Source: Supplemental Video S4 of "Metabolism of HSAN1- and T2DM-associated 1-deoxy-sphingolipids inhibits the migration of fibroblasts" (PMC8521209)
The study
The authors add sphingolipid long-chain bases to cultured NIH-3T3 mouse fibroblasts and follow them in a scratch assay, a simplified model of wound healing. 1-deoxy-sphingolipids are atypical lipids that are elevated in the inherited neuropathy HSAN1 and in type 2 diabetes.

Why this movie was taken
It is one of a set comparing different added lipids. From the text, this one appears to be 1-deoxy-sphingosine (Δ14Z) at the higher of two filmed concentrations; the exact dose is not given, and the file's own caption does not name the treatment. Confluent cells were treated for 2 h with mitomycin C to prevent proliferation, scratched with a pipette tip, rinsed, and given medium with the lipid. Single panel, phase contrast, no fluorescent marker; 6.4× magnification. The cell-free gap runs vertically, with a cell sheet on each side. Methods state one image every 30 min for 48 h, which fits the 96 frames. No clock or scale bar is visible in the frames supplied.

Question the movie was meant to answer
How do the appearance of the cells and their movement into the gap behave over time with this lipid present?

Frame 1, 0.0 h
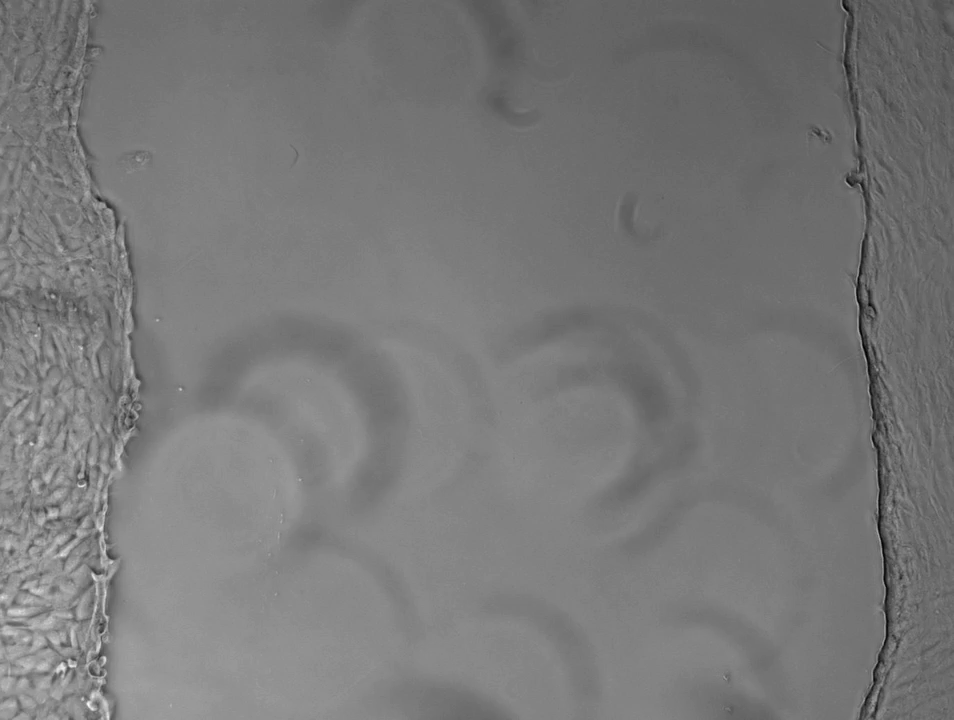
Two sheets of NIH-3T3 fibroblasts face each other across a fresh wound, and the cells have yet to start crossing it. Fibroblasts in a confluent layer are held back by contact with their neighbours. Scratching frees one side of each edge cell, which normally polarises toward the space, pushes out an actin-driven lamellipodium, grips the substrate through integrins and pulls its body forward with actomyosin. Because mitomycin C crosslinks DNA and blocks division, closure should depend mainly on this migration.

The experiment asks whether the added lipid, apparently 1-deoxy-sphingosine, changes that behaviour. It lacks the C1 hydroxyl, so cells cannot convert it to sphingosine-1-phosphate, a migration signal, or break it down by the usual route; other work links 1-deoxy-sphingolipids to mitochondrial and cytoskeletal damage.

At this point the sheets look intact, with tightly packed, elongated cells and few rounded ones. The edges still bear the mark of the tip: a thickened, probably folded or compressed rim with a small clump of rounded cells on one side, and a smooth, sharp border on the other. A few pointed projections may be torn cell remnants or first protrusions, but no broad lamellipodia are evident. The gap is essentially cell-free; its large blurred rings are out of focus, not cells.

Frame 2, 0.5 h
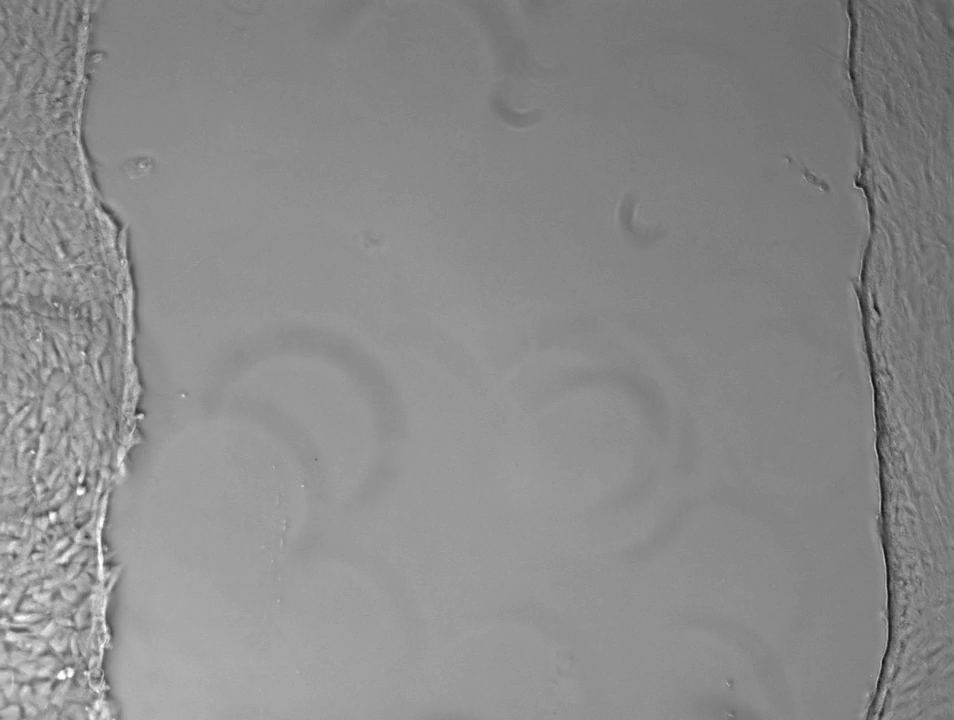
The edge cells are tidying the damaged rim rather than migrating. On the more ragged side, the clump of rounded, loop-like material has lost its distinct outlines and now lies flatter against the sheet. Below it, the uneven border has become a straighter, more continuous strand. Edge cells probably re-spread and pulled loose folds back in with actomyosin tension, though some torn material may simply have detached; a slight focus change may also exaggerate the smoothing.

Several small points still project from this rim, and one has changed shape, but none has widened into a lamellipodium. The opposite border remains smooth and sits very slightly farther back in places, a shift small enough to be elastic recoil or drift. Neither sheet has gained ground.

In other scratch assays, cells often need an hour or more to polarise and build new adhesions, so this pause says nothing yet about the lipid. The sheets show no widespread rounding, which argues against immediate gross toxicity.

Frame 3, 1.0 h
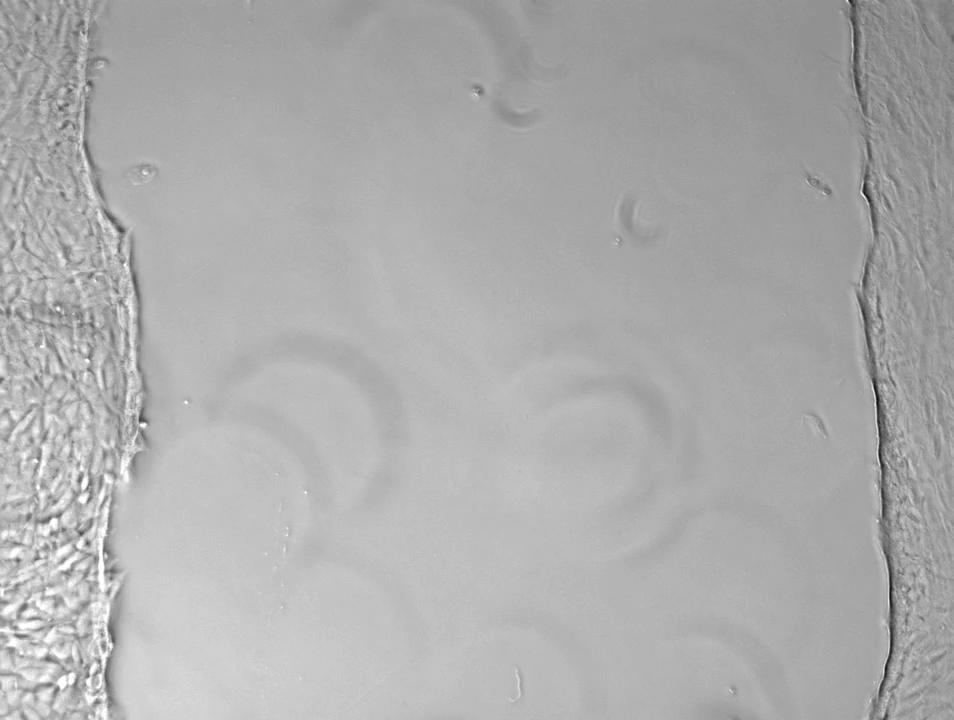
The edge cells are still in the lag phase, and neither sheet has advanced. Both rims shift slightly, but specks on the cell-free substrate shift by about the same amount, so this is drift rather than migration. The pointed projections on the ragged rim persist with narrow tips and no spreading base. They look more like retraction fibres or tethered cell remnants than lamellipodia, though filopodia cannot be excluded.

The smoother border loses a small jag and its dark line softens. The rim may be relaxing or beginning to flatten, but a focus change could look the same.

The gap contains several small rounded or elongated bodies, some newly visible and others gone. Their abrupt turnover suggests loose cells or fragments settling and drifting, not fibroblasts crawling in.

Cells in both sheets remain packed and elongated. Polarisation and adhesion building may be under way unseen; without a control, one hour of stalling cannot be blamed on the lipid.

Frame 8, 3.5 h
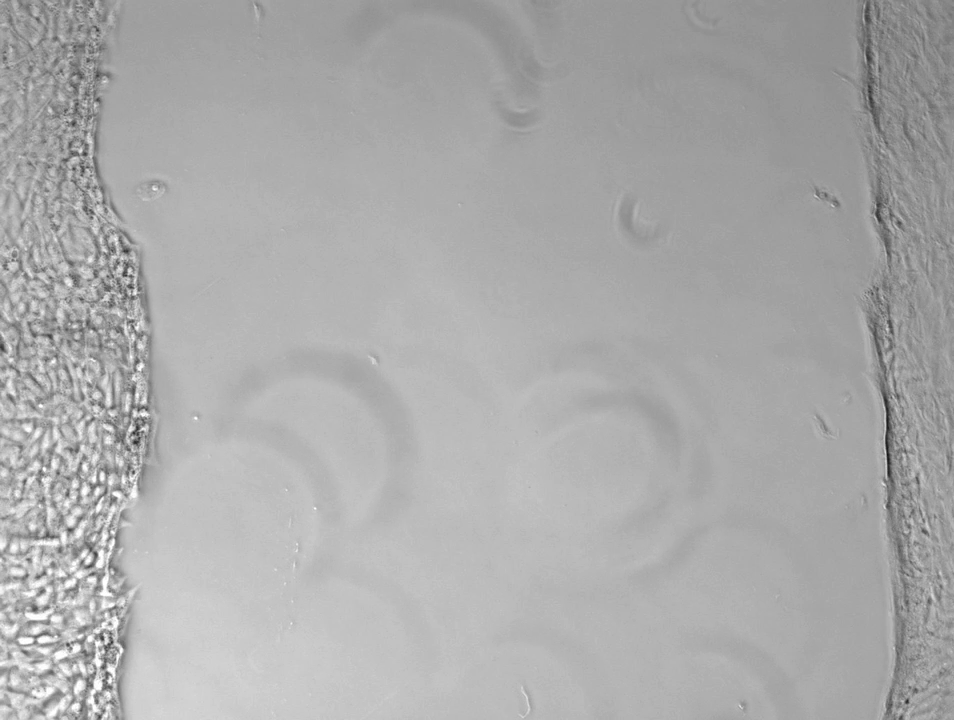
The ragged-side sheet is changing shape before it migrates. From about 2 h, cells in its rim turn dark and granular, first in one patch and then in others along the edge. Behind them, slender cells progressively become shorter, plumper and brighter, which suggests they are contracting or thickening. Focus may add to the brightness, but not readily to the spreading granules.

The granules could be vacuoles, lysosomes, lipid droplets or blebs of dying cells; phase contrast cannot tell. In other cells, the related base 1-deoxysphinganine raises autophagic flux, including in embryonic fibroblasts [PMC8739520], and may dismantle actin stress fibres [PMC4505451], so an early lipid effect is plausible. Scratch damage is an alternative, since the granules concentrate at the rim and the opposite sheet shows much less change.

A thin, web-like membrane now extends beyond the granular patch, so at least some projections I took for retraction fibres may be live protrusions. The opposite border softens and bears a few fine spikes. After allowing for drift, neither sheet has clearly advanced: protrusion has barely begun and no cell body has followed.

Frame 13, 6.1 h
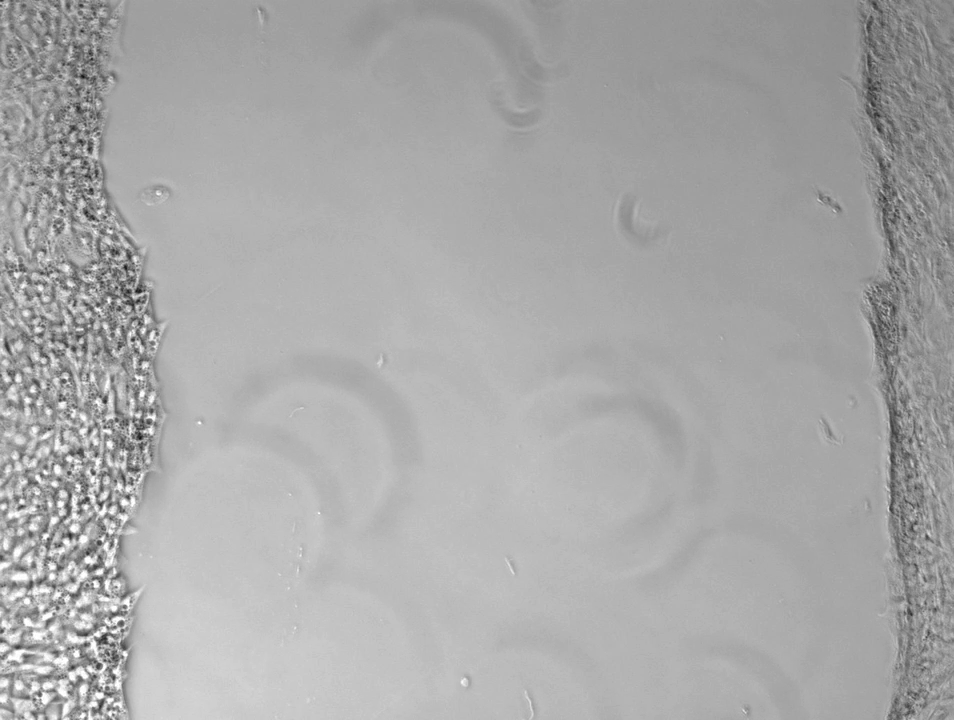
The granular change is spreading through the fibroblasts, while migration remains stalled. On the ragged side, discrete, round dark bodies first accumulate in rim cells, then appear in scattered cells well behind them, becoming widespread by about 5–6 h. The opposite rim also turns coarser and more granular, though less strongly. This spread makes scratch damage alone a weaker explanation and favours a response shared by the culture. In a companion culture of the same set (Video S1, treatment not named in its file), rim cells at this age spread thin lamellae and show no comparable filling. That makes scratch damage or mitomycin C alone unlikely and favours the lipid, if the two cultures were otherwise handled alike.

The round bodies look like swollen endosomes or lysosomes, or lipid droplets, from altered membrane trafficking or lipid storage. Widespread blebbing death seems less likely, because the cells stay in place and the sheets remain continuous. Many cells are also plumper and less elongated, perhaps reflecting weaker spreading or increased contraction.

The ragged rim now bears more sharp, triangular membrane points with concave margins, probably stretched between adhesions. They persist and some enlarge, but after allowing for drift, neither sheet has gained meaningful ground.

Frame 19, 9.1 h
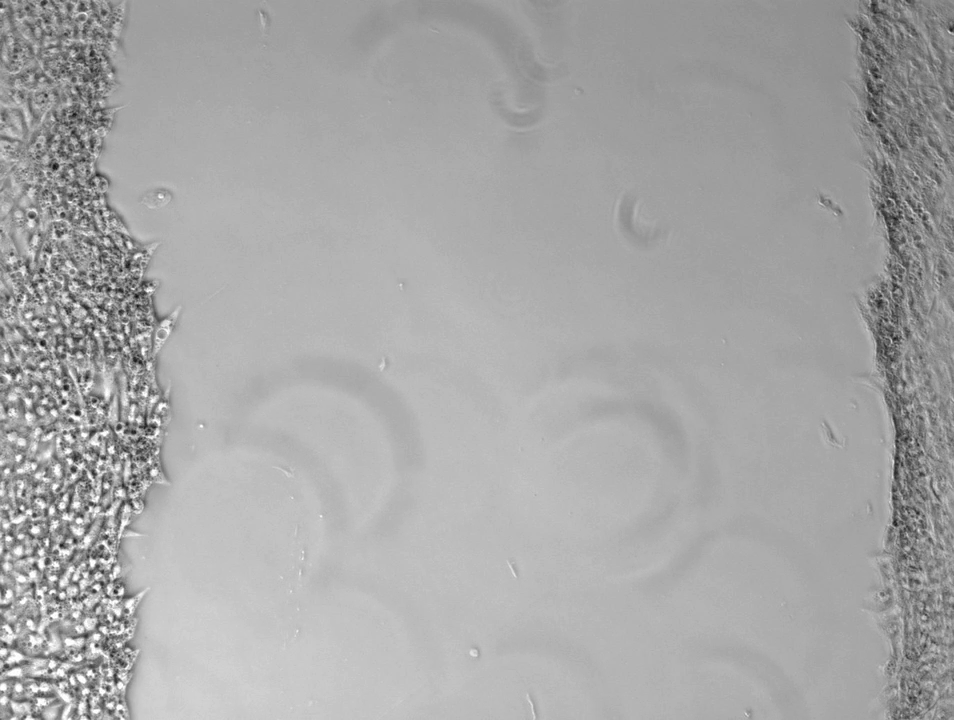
The fibroblasts keep filling with round bodies, and one edge cell makes the first real attempt to migrate. On the ragged side, a membrane point that was already present at 6 h lengthens from about 6.6 h to 8 h, and the cell behind it becomes a spindle. It stays attached to the rim and its tip gains no more ground by 9.1 h. Actin-driven protrusion and adhesion therefore still work in at least some cells, but the neighbouring points remain narrow and the sheet has not followed.

This cell also shows what the filling involves. One of its several round bodies nearly doubles in width between 6 and 9 h, while smaller ones near it shrink or vanish. That is how a vacuole grows, perhaps by fusion, and the smooth, clear interior suggests fluid rather than lipid, though the membrane is unidentified. Across the sheet, the bodies become larger, more distinct and more widespread, so continued endolysosomal swelling is the likelier reading. The opposite rim now develops a coarse granular band and its smooth border breaks into fine spikes, a delayed, similar response that strengthens the case for a culture-wide effect. Both sheets remain continuous, without mass detachment.

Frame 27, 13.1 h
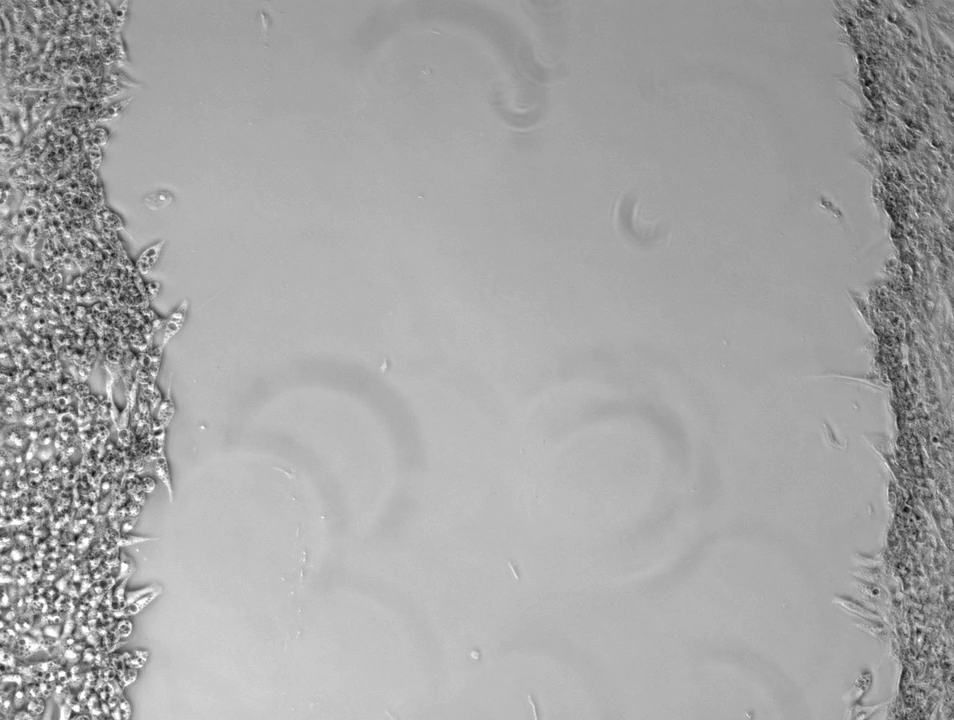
Individual edge fibroblasts on both sides are now polarising into the wound, but the sheets barely follow. On the ragged side, several membrane points gain cell bodies and become spindle-shaped leaders, including one loaded with dark round bodies. Vacuole-like or droplet-like filling therefore does not by itself block protrusion and adhesion. The leaders gain little ground and stay anchored at their rears, perhaps because neighbour contacts or rear adhesions fail to release.

The opposite rim has become more active: from about 10.6 h its fine spikes lengthen into slender processes, clustered in places, and one stretch of border advances slightly while substrate debris stays put. These cells look narrow rather than broadly spread, suggesting limited lamellipodial protrusion.

Just behind the ragged rim, a small opening widens within the sheet and the cells bordering it stretch into strands. Contraction or loss of cell contacts has probably opened it. The granular change persists across this sheet, still without mass detachment.

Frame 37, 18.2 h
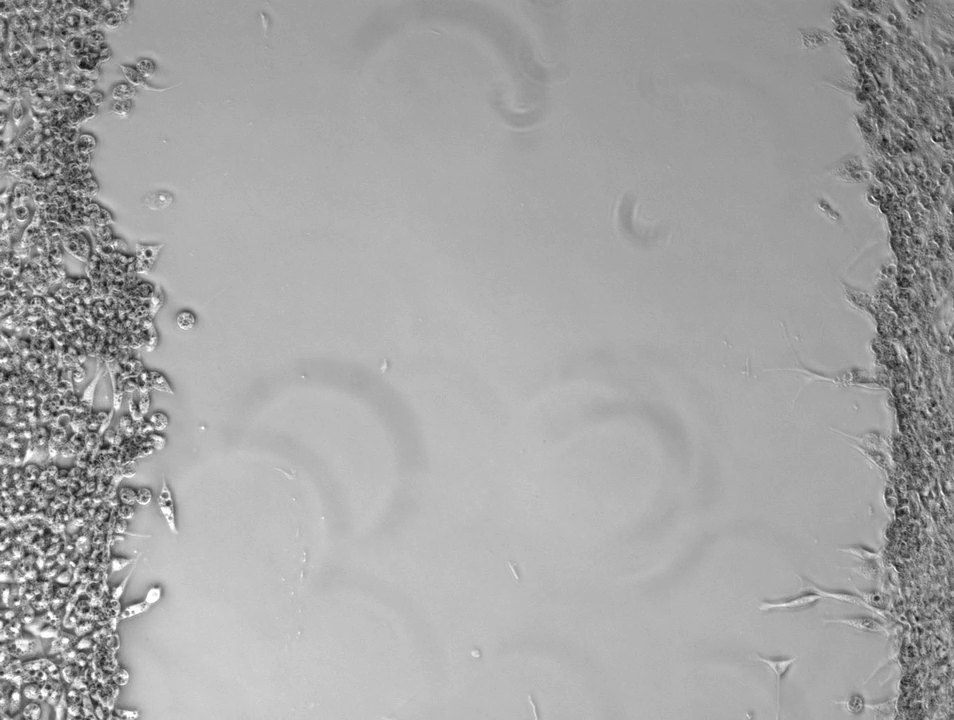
The two sides are diverging: the ragged-side sheet is losing cohesion and spreading, while the opposite rim sends out its first far-reaching migrants. On the ragged side, one spindle leader breaks free by about 14 h, then rounds into a sphere packed with dark bodies and stays put. Retained rear attachments therefore cannot be all that limits migration, as I suggested earlier; this cell loses polarity once free. Another leader separates but gains little ground, and a third swells into a bright, blunt tip. Many cells behind them round into distinct granular balls, gaps open between them and parts of the rim retreat. Weakening adhesion and failing cytoskeletal tension control are likely, perhaps with early death, though lysis is not evident.

Across the wound, processes lengthen and branch, mainly after 15 h; one cell or chain reaches well into the gap, and a thin, pronged cell stands apart. They extend as narrow arms with no broad lamellipodia, so motility persists, but too few cells move to close the gap.

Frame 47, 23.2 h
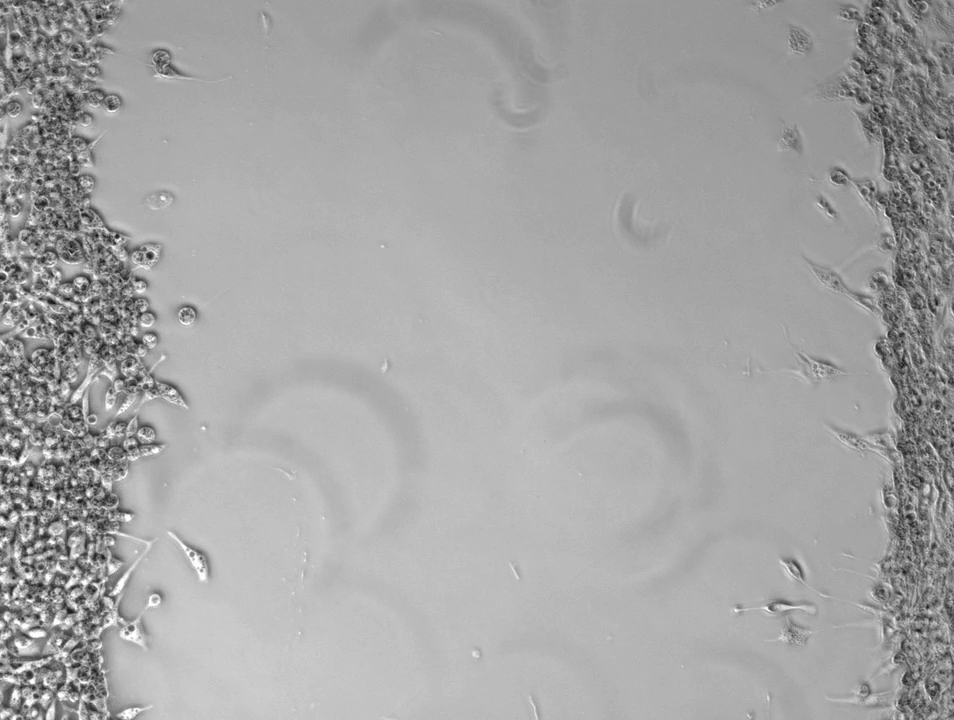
Migration is now the work of single escaping fibroblasts, while the sheets behind them hold or slightly retreat. On the smoother side, the chain reaching into the gap breaks up by about 21 h into separate cells, one narrow with swollen ends. Others leave the rim as spindles or small, ragged, spread cells, so protrusion is no longer only slender arms. Their departure, plus contraction, probably explains why parts of this rim sit farther back while substrate debris stays put.

On the ragged side, the free spindle leader crawls slowly, draws out a long tail by 22 h and then retracts it. Losing neighbours therefore does not always abolish polarity, and a cell full of dark bodies can still complete a crawling cycle. The earlier sphere stays stalled, and the blunt-tipped leader fails: its body pulls back toward the sheet, leaving a small bulb on a thin tether. Many cells behind remain rounded and granular, consistent with weakened adhesion, but there is no mass detachment, and the gap remains wide open.

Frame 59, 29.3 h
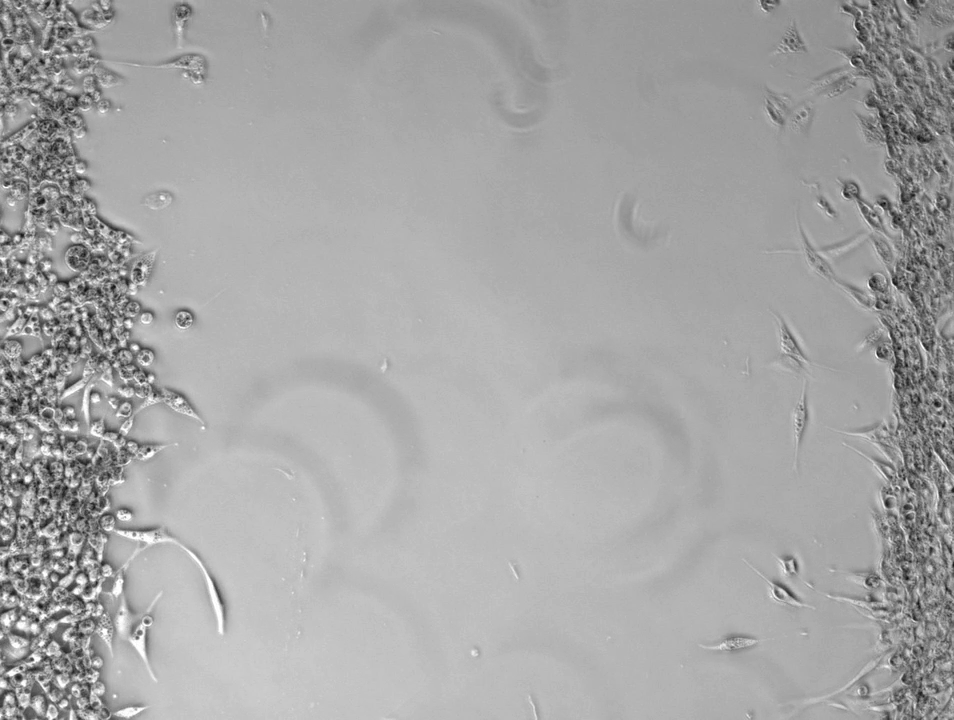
The fibroblasts can still protrude, but many no longer turn protrusion into efficient travel. On the ragged side, the spindle leader advances its front while its rear stays near the rim, so from about 25 h its body is drawn into a thin arc and the tail comes to meet a process from a rim cell. Its earlier tail retraction was therefore not a sign of reliable crawling. Rear adhesions are probably failing to release, or actomyosin contraction is too weak to pull them free. Another free cell moves outward with a long tail stretched behind it, and the failed blunt-tipped leader extends again, now along the wound edge. The stalled sphere stays put.

On the smoother side, more cells leave as spindles, and one that had been small and ragged moves farthest, elongating as it goes. Several lie nearly parallel to the rim, suggesting weak directional persistence. The ragged-side sheet remains rounded and granular, and neither sheet advances appreciably.

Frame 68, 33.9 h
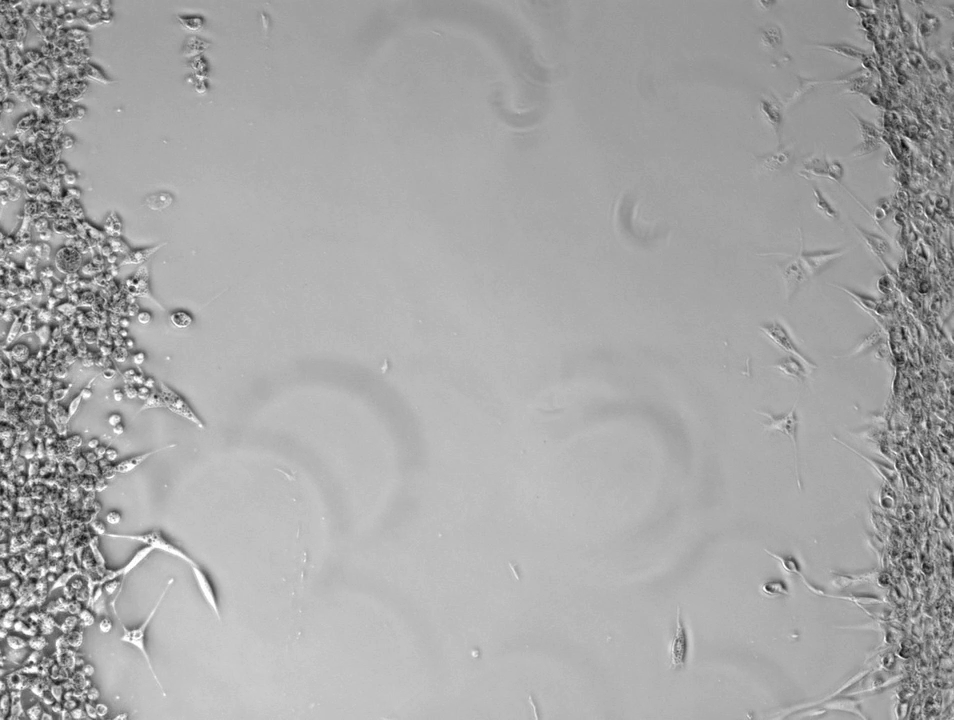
The escaping fibroblasts repolarise without gaining much ground, and the ragged side keeps losing cohesion. The farthest migrant from the smoother side crawls outward until about 31–32 h, then sprouts several points and turns parallel to the wound, where it stalls. Neighbouring spindles also become pronged or star-shaped. Competing protrusions have probably replaced a single stable front, so weak persistence limits these cells more than failure to protrude.

On the ragged side, the rim cell that met the spindle leader's tail shifts its own body out along the shared strand by about 31 h, then stops, with a thin tether still running back to the rim. A second rim cell reaches the same junction by 33.9 h. The leader's arc straightens and its tip slips back slightly, so it now appears to be pulling against a chain of anchored cells rather than only its own tail. The cell with the long tail sheds or retracts it by about 33 h, but then becomes part of a beaded granular cluster, so rear release does not rescue travel. Cells bridging the opening behind this rim retract or round, and the opening merges with the wound. Weakened adhesion, perhaps with some cell death, could explain this; the gap remains wide open.

